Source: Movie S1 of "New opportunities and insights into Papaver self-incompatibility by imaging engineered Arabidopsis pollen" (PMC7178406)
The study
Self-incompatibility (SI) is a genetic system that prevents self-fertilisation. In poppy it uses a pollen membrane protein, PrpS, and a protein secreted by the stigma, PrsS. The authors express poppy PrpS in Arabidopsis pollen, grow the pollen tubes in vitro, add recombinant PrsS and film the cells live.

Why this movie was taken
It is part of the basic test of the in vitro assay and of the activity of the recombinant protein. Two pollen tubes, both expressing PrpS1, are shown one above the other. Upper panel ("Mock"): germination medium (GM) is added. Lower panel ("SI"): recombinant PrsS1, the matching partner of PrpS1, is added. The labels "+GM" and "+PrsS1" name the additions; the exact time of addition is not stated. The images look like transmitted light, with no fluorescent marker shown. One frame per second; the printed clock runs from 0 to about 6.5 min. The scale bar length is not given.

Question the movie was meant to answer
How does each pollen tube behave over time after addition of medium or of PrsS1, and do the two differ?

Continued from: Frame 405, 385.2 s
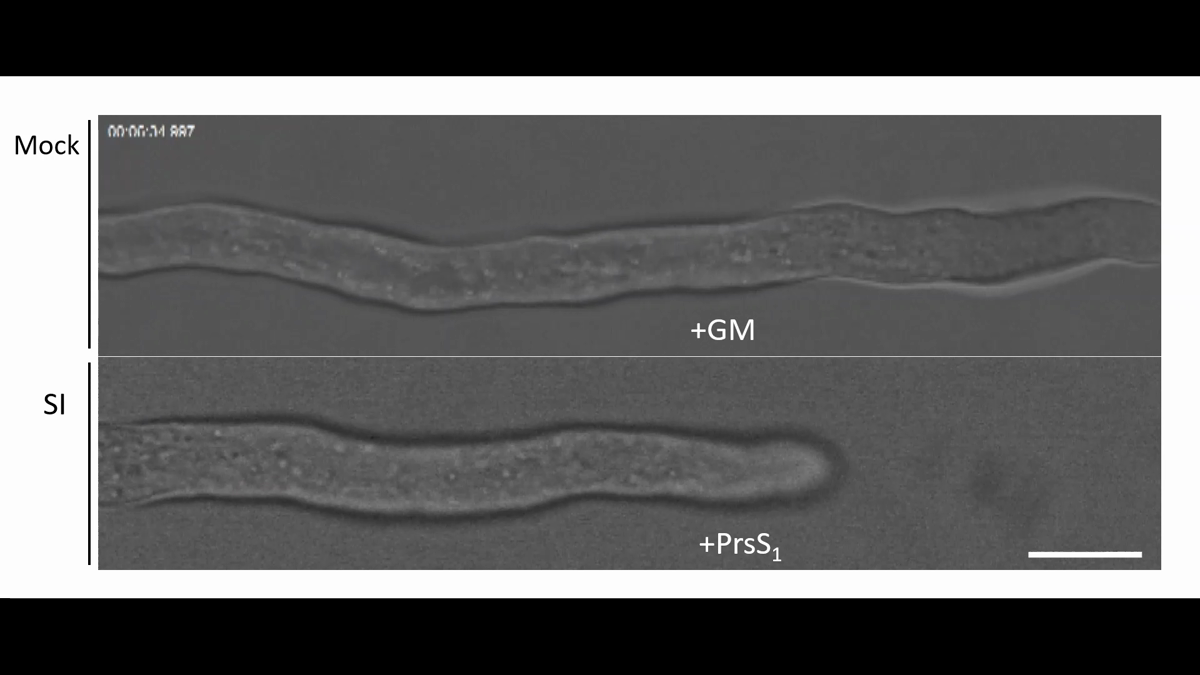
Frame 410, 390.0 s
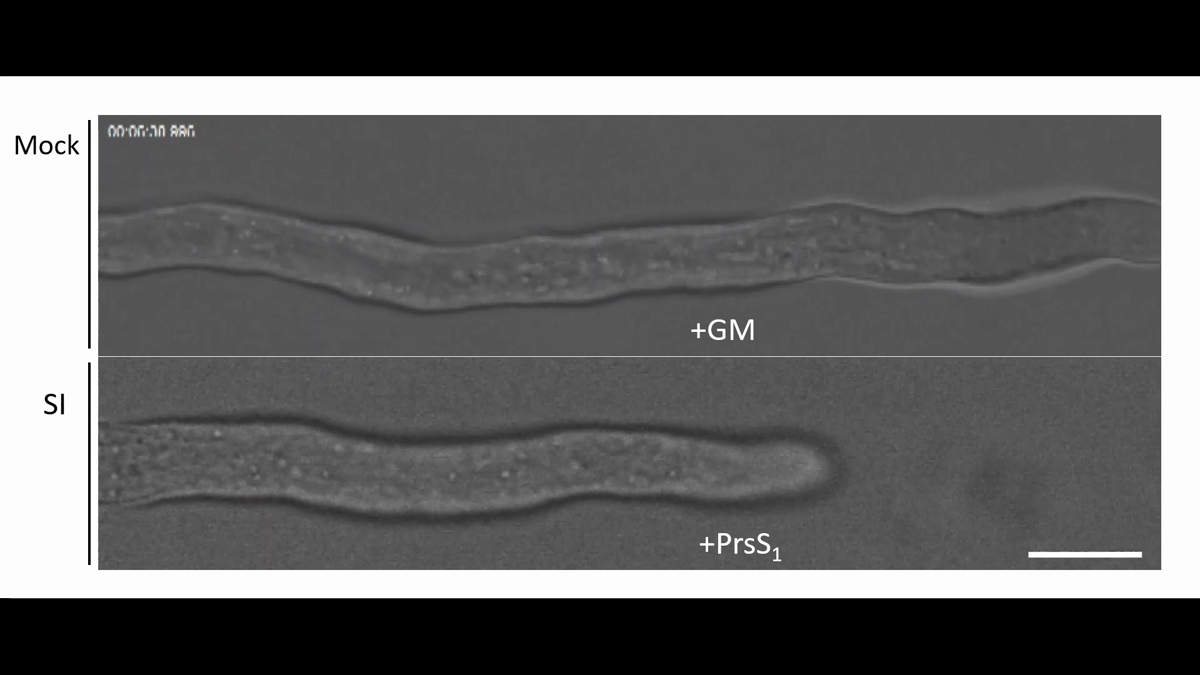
The SI tube stays arrested, with its larger organelles essentially parked. Over these 5 s of the movie's clock its apex gains nothing, and two bright granules in mid-shank hold their positions and spacing. Only faint, fine texture changes around them, which could be small local jostling or noise.

The mock tube is a useful control over the same seconds: its granules regroup within each second and line up in lengthwise streaks, so myosin-driven transport along actin is probably still running. Five seconds is therefore long enough to reveal normal streaming, which strengthens the case that bulk transport in the SI cell has failed. Its apex is out of view, so growth can no longer be checked, but the older wall keeps its shape.

The SI cell ends the movie with an intact outline and no sign of bursting. PrsS1 is thus followed by growth arrest and then loss of bulk transport. Whether this cell goes on to die remains unseen; in incompatible poppy pollen, programmed death follows only hours later [PMC13098185].

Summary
A pollen tube is one cell that grows by secreting new wall at its dome, while actin and myosin carry organelles through the shank. Both PrpS1-expressing tubes begin this way. The mock tube extends at roughly half a scale bar per minute, passes the medium label (from about 1:26) without pausing, gains about three bars by 5:43 and leaves view near 6:10. Its organelles stream to the end.

The SI tube gains about half a bar by 1:23. PrsS1 is labelled from about 0:38; growth slows over the next minute, nearly ceases by 1:45 and does not resume. Its organelles keep moving after arrest, at first in both directions, slow from about 3:10 and are parked by about 5:10. The cell keeps its outline and does not burst. In poppy, SI acts through calcium influx, acidification and actin rearrangement; Arabidopsis tubes expressing PrpS1 also lose actin filaments and ATP within about 10 min of PrsS1 [PMC9796540]. These changes probably explain the arrest here too, but none is visible.

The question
The two tubes clearly differ: the medium-treated tube keeps growing and streaming, whereas the PrsS1-treated tube stops growing about a minute after its label and loses bulk transport over three minutes later. The frames at 0.0 and 87.7 s show both growing, with the SI tube already lagging; those at 186.9 and 335.6 s show only the mock apex advancing; that at 390.0 s shows the SI tube still arrested.

The movie therefore answers the behavioural question clearly for this pair. It only partly answers whether PrsS1-PrpS1 recognition is the cause: there is one tube each, exact addition times are unknown, and no mismatched or inactivated PrsS control is shown. In earlier work such controls did not trigger actin foci in PrpS-expressing Arabidopsis pollen [PMC3695568].

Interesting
1. Tip growth fails about three minutes before bulk transport. Apical secretion may be more sensitive than the shank's actin cables, or energy may run down later. In another PrsS1-treated tube of the same study (Movie S2), cables thin over the first five minutes and actin foci dominate by about 6.5 min, so transport here, ending about 4.5 min after the label, may stop as cables are lost. I am confident of the order in this cell, not of its cause. Imaging an actin marker with calcium, pH or ATP sensors, and organelles in the same tube, would test it.

2. Large dark granule groups withdraw toward the grain after arrest, yet other granules run forward along one flank until about 3:10, and moving granules come closer to the arrested apex. Forward transport in the shank therefore outlasts growth, while sorting behind the tip may loosen. Confidence is moderate, because single granules are hard to match and focus drifts. Fast z-stacks of labelled organelles would separate forward from backward flux.

3. The mock tube lays down shallow bulges and waists, veers and partly re-centres, while its granule-poor zone halves at steady speed. Secretion position and zone length may vary without limiting growth rate. I am fairly sure of the shape, less sure of the zone. Tracking wall width with secretion, pectin or ROP markers in untreated and PrpS1-expressing tubes would show whether this is normal.

